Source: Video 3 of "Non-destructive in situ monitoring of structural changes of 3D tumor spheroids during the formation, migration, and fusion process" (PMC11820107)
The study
The authors build a low-cost device from 3D-printed parts, magnets and a first-surface mirror that sits in a 35 mm petri dish on an ordinary inverted microscope. The mirror sends light from the side of a sample into the objective, so the x-z profile can be imaged as well as the usual bottom view (x-y). They use it on three-dimensional tumor spheroids.

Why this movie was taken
It belongs to the tests of the imaging setup. It is a single-panel side-view recording of different spheroids in 2 wt% agarose micro-wells in culture medium; the sample stage is moved to locate them. Transmitted light from a xenon lamp, no fluorescent marker; colours are not a stain. A label in the frames marks the agarose micro-well. Cells are probably DU 145 human prostate cancer cells (the line used for spheroids in the paper; not stated for this movie). No drug treatment is mentioned. Scale bar 200 µm; frame interval and objective not given for this movie.

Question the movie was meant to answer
What can be seen of spheroids in their micro-wells from the side, and how do views from one to another compare as the stage is moved?

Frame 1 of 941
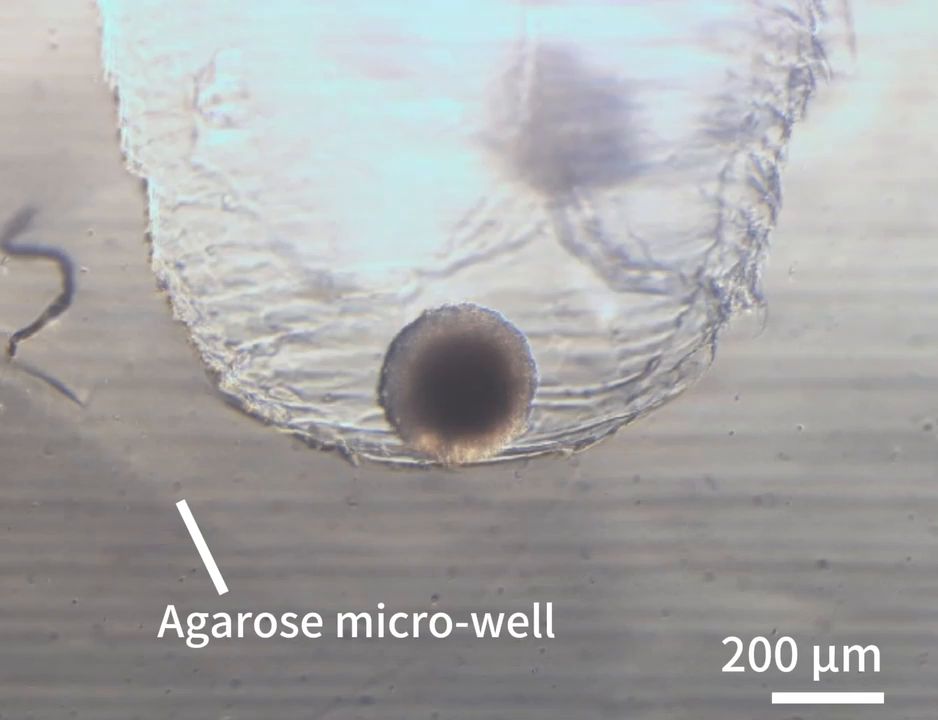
The tumor cells, probably DU 145 prostate cancer cells, have pulled themselves together into a compact spheroid that rests on the curved floor of its agarose micro-well. Agarose offers integrins almost nothing to grip, so in such wells cells settle by gravity, bind one another through cadherins and tighten the aggregate with their actin cytoskeleton; that assembly was finished before filming. The spheroid is now about 280 µm across and nearly as tall as it is wide, round overall but with a sharp, finely bumpy margin, probably because single surface cells bulge slightly into the medium. It does not spread along the gel, which fits cell-cell cohesion outweighing adhesion to the wall. Its near-full height, which a bottom view alone could not show, suggests an aggregate that has already rounded up.

The centre is dark because light must cross the most cell layers there, while the thin rim transmits more. In other spheroids of this size, oxygen and nutrients supplied from the surface can run low inside, leaving proliferation mostly near the rim, but unstained darkness cannot reveal hypoxia or necrosis. The blurred dark body higher up could be another spheroid in a well at a different depth or an optical double of this one.

Moving the stage will compare the profiles of separate spheroids, so differences between them will not represent growth over time.

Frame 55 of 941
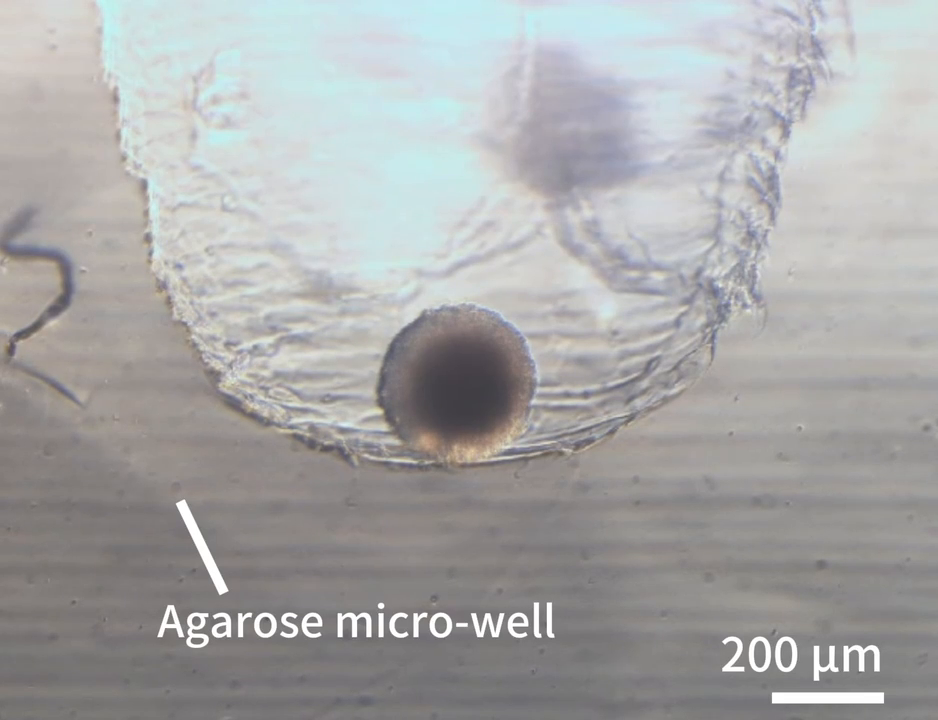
The spheroid holds its shape and its seat on the well floor through this interval: its diameter, rounded outline and contact with the agarose are unchanged, and no cells leave the rim or crawl along the gel. That fits a finished aggregate whose cohesion and surface tension are in balance with its small weight. Growth or compaction in spheroids generally takes hours to days, so a short recording would probably miss either, and with no frame interval given this stillness cannot be turned into a rate.

The faint shift in brightness low on the spheroid and across its dark core comes with a slight change in focus or lighting, so it says nothing about density or viability. The blurred body also keeps its place relative to the spheroid and well wall, so the stage has not yet moved on and there is still only one sharp profile to judge.

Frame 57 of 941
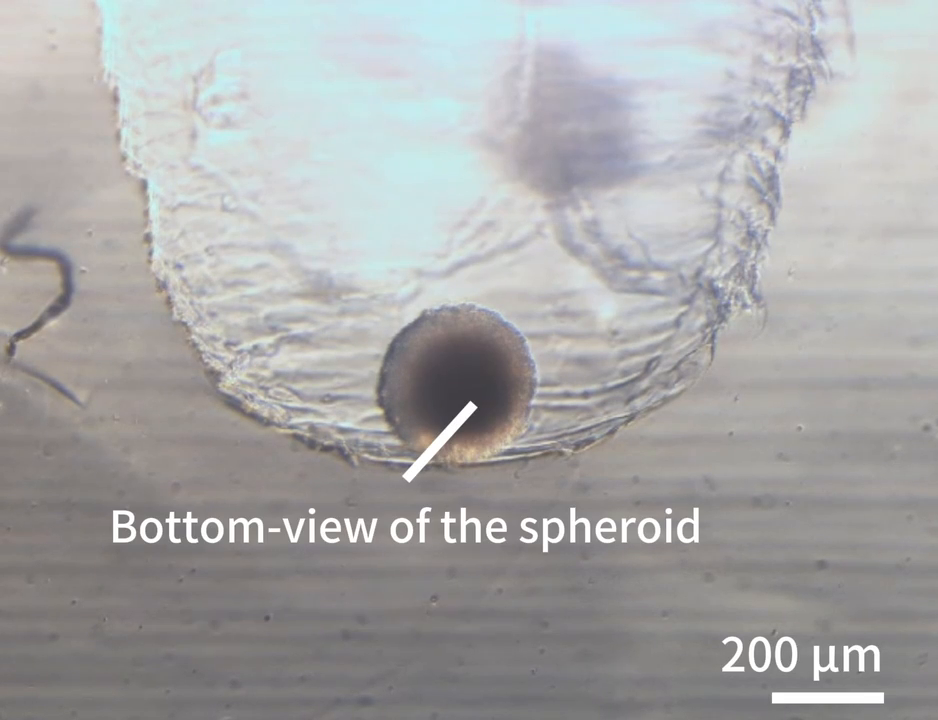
The spheroid does not change over these two frames: its outline, dark interior and place on the agarose floor all stay the same. The new label calls this a "Bottom-view", but the scene does not fit one. The well wall is a U that opens upward, the spheroid sits at its lowest point, and gel lies beneath, which is where gravity would put a weakly adherent aggregate in a side profile. In a true bottom view of a comparable well in this study, evenly lit concentric wall rings surround the spheroid instead. The label is therefore probably a mistake, and the vertical extent of the spheroid can still be read as its height.

Read this way, the near-equal height and width show that the cells have drawn the aggregate close to a sphere instead of leaving it as a flattened bed on the well floor. The dark centre then reflects the light path through its horizontal depth. The blurred body could be a spheroid in another row of wells or a double image; these frames cannot decide.

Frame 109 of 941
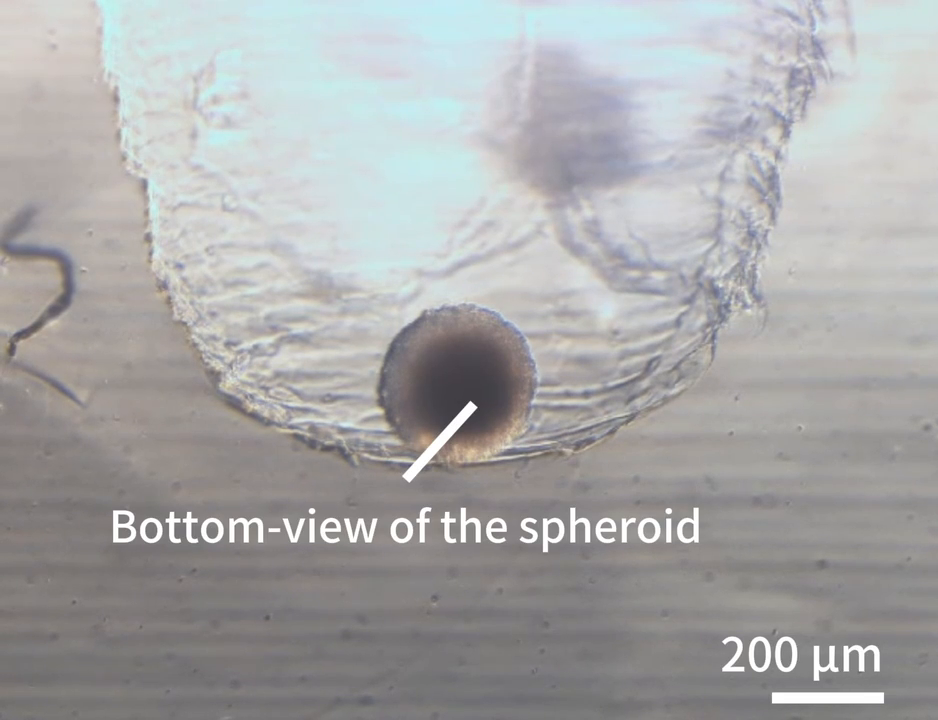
The spheroid does not visibly change in this interval. It stays about 280 µm across and in the same place on the agarose floor, no cells detach from its rim, and the blurred body keeps its position too. The stage is therefore still holding this one view, and the stillness adds no evidence about growth or viability.

The fine bumps on its margin can be followed from start to finish. Tension across the whole aggregate can keep it round while each outer cell stays a little domed, depending on how strongly it adheres to its neighbours. In other spheroids, tighter compaction flattens these bumps, so this one may be well rounded without having a fully flattened surface layer. The bumps do not shift detectably here, so they give no sign of blebbing or shedding.

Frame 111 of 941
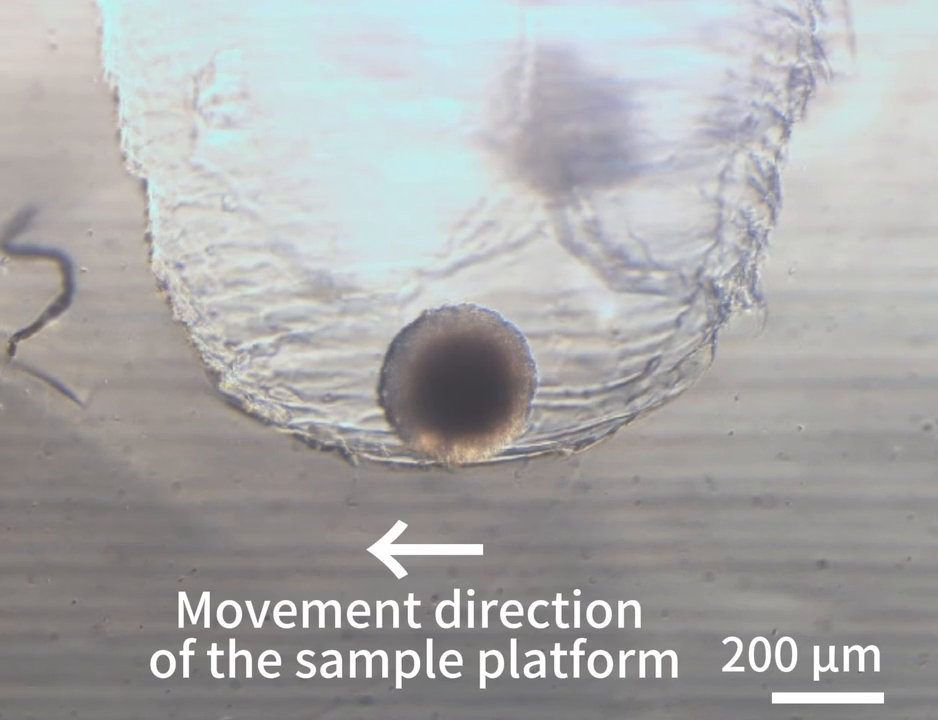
The spheroid has not changed over these two frames. It is still about 280 µm across, with the same finely bumpy margin and the same seat against the agarose edge, and neither it nor its well has moved. The new arrow only announces that the sample platform will travel, so any coming displacement will be transport by the stage, not cell migration.

That movement could be informative about attachment. Cells adhere poorly to plain agarose, so this spheroid is probably held by gravity and the well's shape rather than by integrin anchorage. If it moves exactly with the wall, it is simply being carried. If it rolls or lags, that would support weak attachment.

With the pointer gone, the dark interior is seen to be continuous and roughly central, as expected for a solid, rounded aggregate. The lighter margin beside the agarose edge is probably light bent there, not a different cell population.

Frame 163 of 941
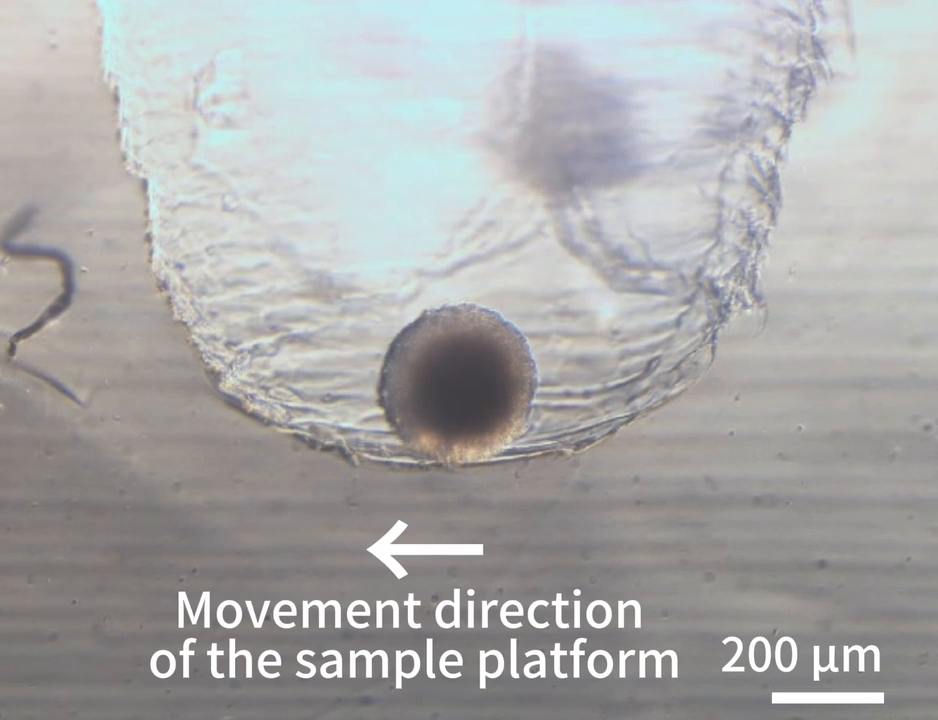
The spheroid stays at mechanical rest: it remains about 280 µm across with the same bumpy margin, and it neither spreads nor sheds cells against the agarose. The well wall, the fibre in the gel and the blurred body also hold their places, so despite the arrow the stage has not visibly moved and the attachment question remains untested. The slight brightness changes say nothing about the cells.

The base of the spheroid remains at the lowest point of the U-shaped wall, with no cells climbing either side. Cells that gripped the gel could spread up the curve, so this fits an aggregate held by gravity and the well's shape. Its nearly equal height and width persist too, but an aggregate this small weighs very little in medium, so the lack of sagging alone says little about how strong the cohesion is. The overlapping wall lines also hide the exact contact, and a small adherent patch cannot be excluded.

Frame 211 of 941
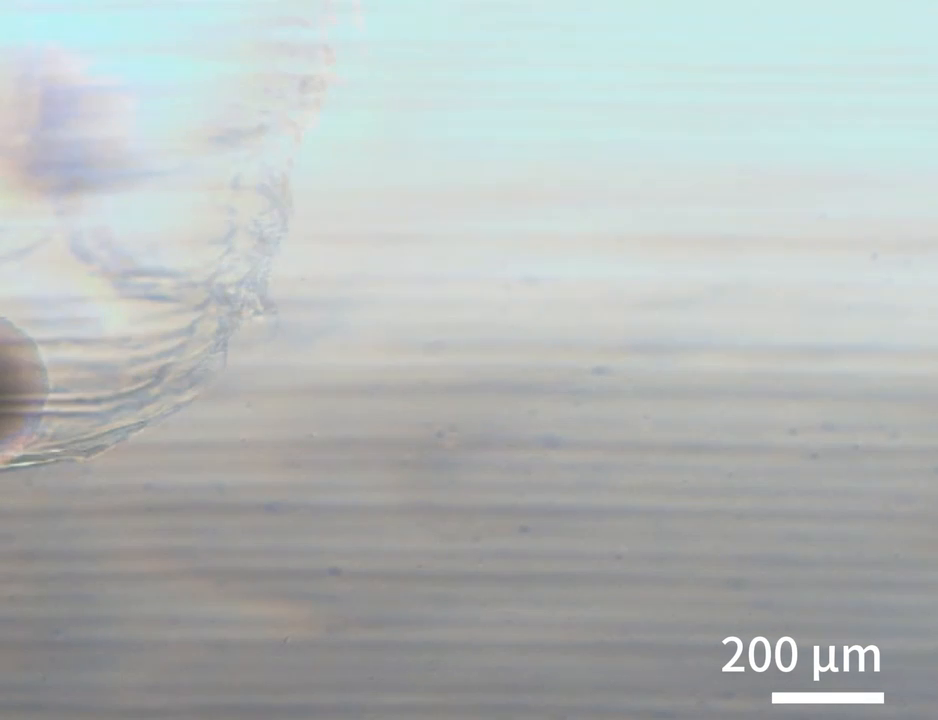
The spheroid is carried passively with its agarose well as the platform moves about 0.9 mm and then pauses, leaving only one flank of the spheroid in view. The spheroid's margin, the rough well wall and the blurred body all shift by nearly the same distance, so no cell migration is involved. The fading disc left where the spheroid had been is a video ghost, not a second aggregate.

The visible flank keeps its curve and its spacing from the wall, and no cells are seen trailing behind, which fits strong cell-cell cohesion. The attachment test proposed at frame 111 is weaker than it sounded: medium in such a small well probably moves with its walls, so even a loose spheroid would feel little drag, and rotation of a nearly symmetric body would be hard to see.

The gel beyond the wall shows no recognisable cells, only specks that are probably debris, consistent with agarose confining tumor cells that can neither grip nor digest it.

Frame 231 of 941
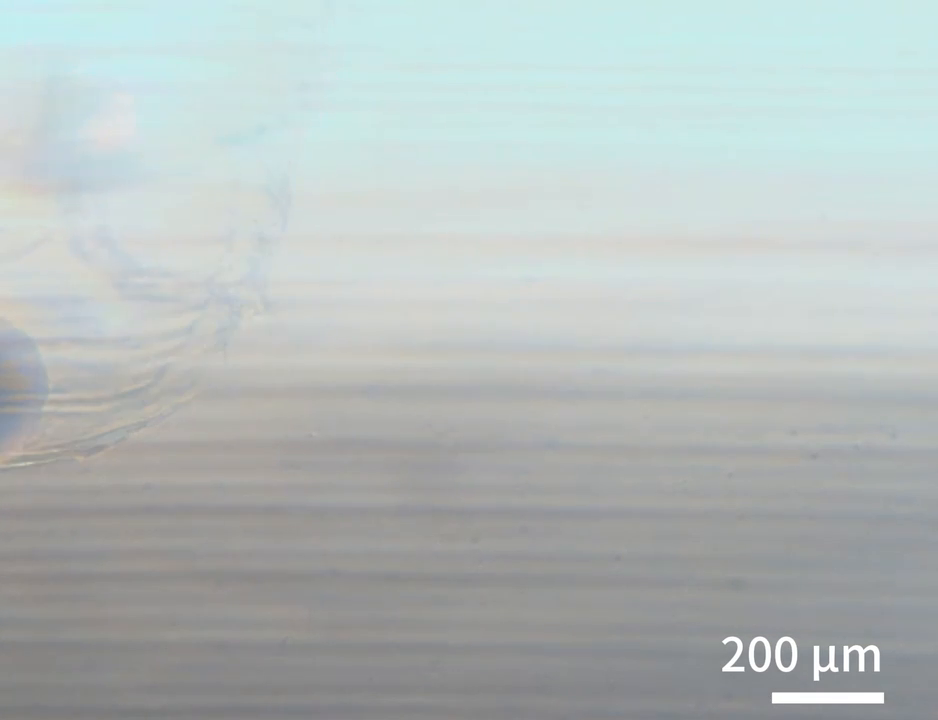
The spheroid itself probably did not change here; the platform most likely moved on and carried it and its well out of view. Its dark flank and the rough agarose wall turn pale together in one abrupt step, then stay pale without shifting. A packed spheroid cannot become translucent that fast: cell death or dispersal would roughen the margin and release cells over hours, and neither would fade the inert gel as well. The pale outline is therefore probably a leftover video ghost, like the one noted earlier, and its curve should no longer be read as evidence of cohesion. A sudden lighting change is less likely, because several specks in the gel also vanish while others appear, as expected if new gel is passing.

That gel still shows no recognisable cells or second spheroid, consistent with tumor cells being confined to their wells. The attachment question remains open.

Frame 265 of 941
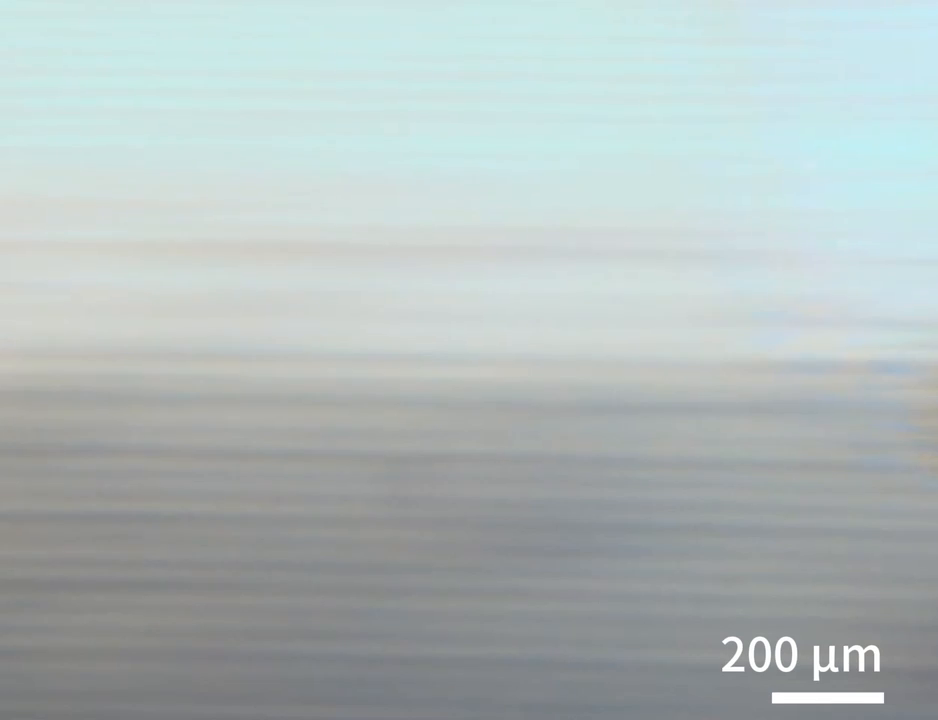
The first spheroid has left the field, and the platform is now bringing in the next micro-well. The first spheroid's pale flank and well wall fade once more without shifting, then vanish in one step at about frame 243, leaving no fragments or loose cells behind. That supports the frame 231 reading of a video ghost and argues against the aggregate dissolving.

In the same step the sloping wall of another well appears at the far side of the field. At about frame 253 it is replaced by a blurrier edge extending farther into the field, so the well is being carried inward. A warm-toned patch also appears at the very border of the field, inside this well and near its floor. It is probably the flank of a second spheroid just entering, but blending of successive pictures hides its margin, so its shape cannot yet be judged.

The agarose between the two wells holds no recognisable cells, which fits tumor cells staying cohesive and confined, though single cells could be missed at this focus. The diffuse dark patch in that gel has no cellular margin and is probably a defocused feature.

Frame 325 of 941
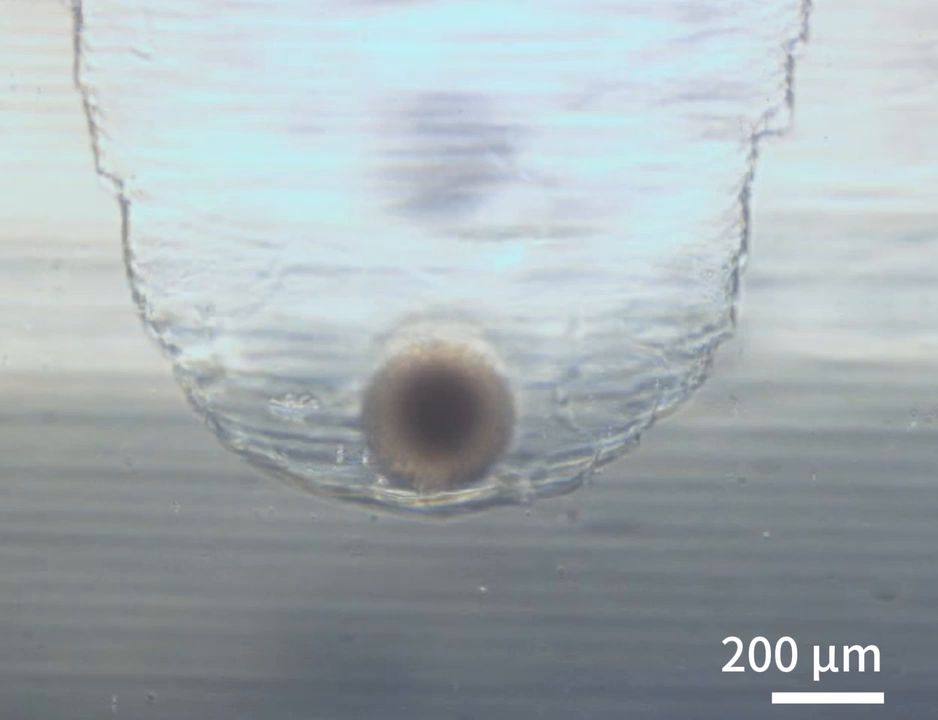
A second tumor spheroid comes into view, carried in by the platform inside its own agarose micro-well. The paired discs during transit are video ghosts, not aggregates fusing. The spheroid is about 270 µm across and nearly as tall, so it closely matches the first. Cells probably seeded in similar numbers and pulled together by cadherin adhesion and actomyosin tension would converge on this compact shape.

The spheroid sits at the lowest point of a U-shaped well about 1.3 mm wide higher up, as gravity would place cells that cannot grip agarose. This is the same side profile as the first spheroid's, so their heights can be compared.

A blurred body lies about 0.4 mm above this spheroid and travels with it, as in the first well. There it stood about 0.2 mm to one side, but here it is almost straight above, so a fixed optical double is not an easy explanation; an out-of-focus spheroid in another row of wells remains possible. The pale cap on the spheroid could be refraction, a defocused rim or loose cells.

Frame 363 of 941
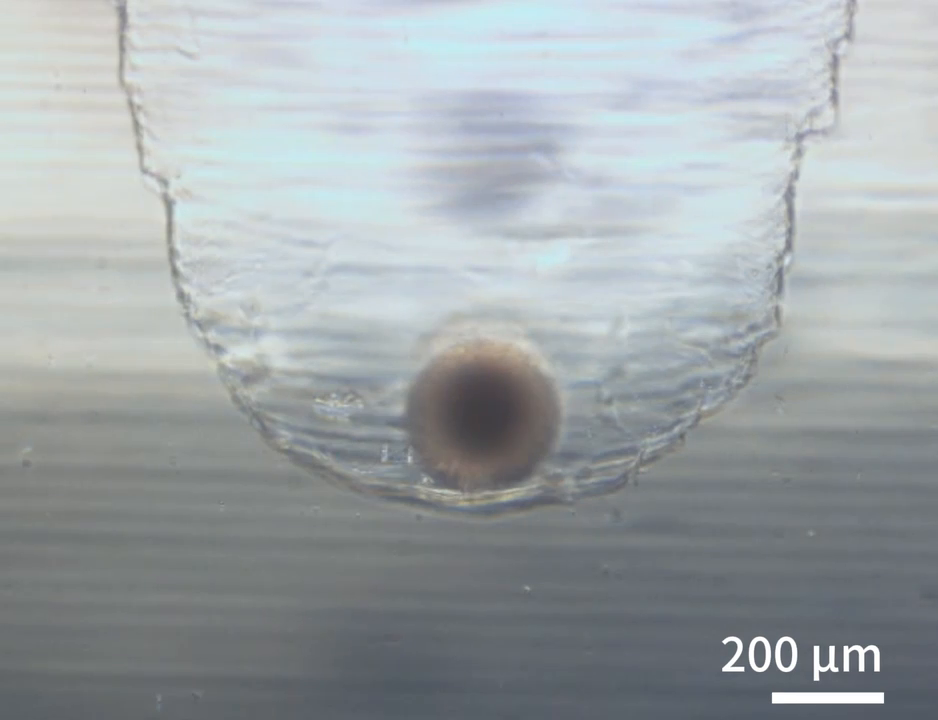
The second spheroid stays intact and seated at the bottom of its well while the platform nudges both sideways by about 80 µm. After a still period, one quick step carries the spheroid and both well walls almost equally, so this is transport, not migration. The spheroid keeps its width of about 270 µm and its round profile, and no cells are seen shed. The brief softening of its margin during the step is motion blur and clears once it stops.

Its return to rest at the well's lowest point fits gravity and the curved floor holding it without integrin anchorage. Such a small move, with medium probably carried along, cannot rule out weak sticking or slight rotation.

The pale cap keeps its shape and place on the spheroid, making freely drifting cells less likely, though refraction or loosely attached cells remain possible. The blurred body also moves with the well, so it is not a mark fixed in the optics.

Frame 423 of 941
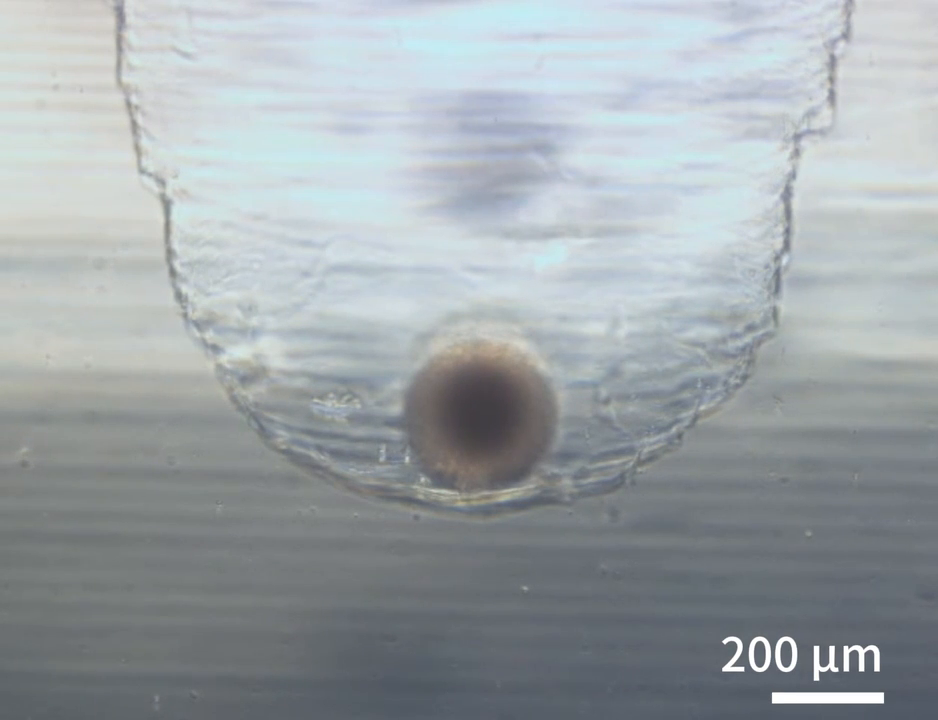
The second spheroid stays at mechanical rest on the well floor. It keeps its roughly 270 µm width, nearly equal height and dark centre, and no cells spread along the agarose or leave the margin. The only displacement is about 5 µm, shared by the spheroid and both well walls, so it is stage drift rather than migration.

With the profile steady, the base of the spheroid is informative: its sides curve inward to meet the floor over a narrow region, with no visible foot of cells spreading outward. In other aggregates, this non-wetting shape arises when cells bind one another much more strongly than the substrate, which is probably the case here. Overlapping wall lines hide the exact contact, however, so a small adherent patch cannot be excluded.

The pale cap also persists unchanged. It neither settles nor disperses, but this does not separate refraction from loosely attached cells.

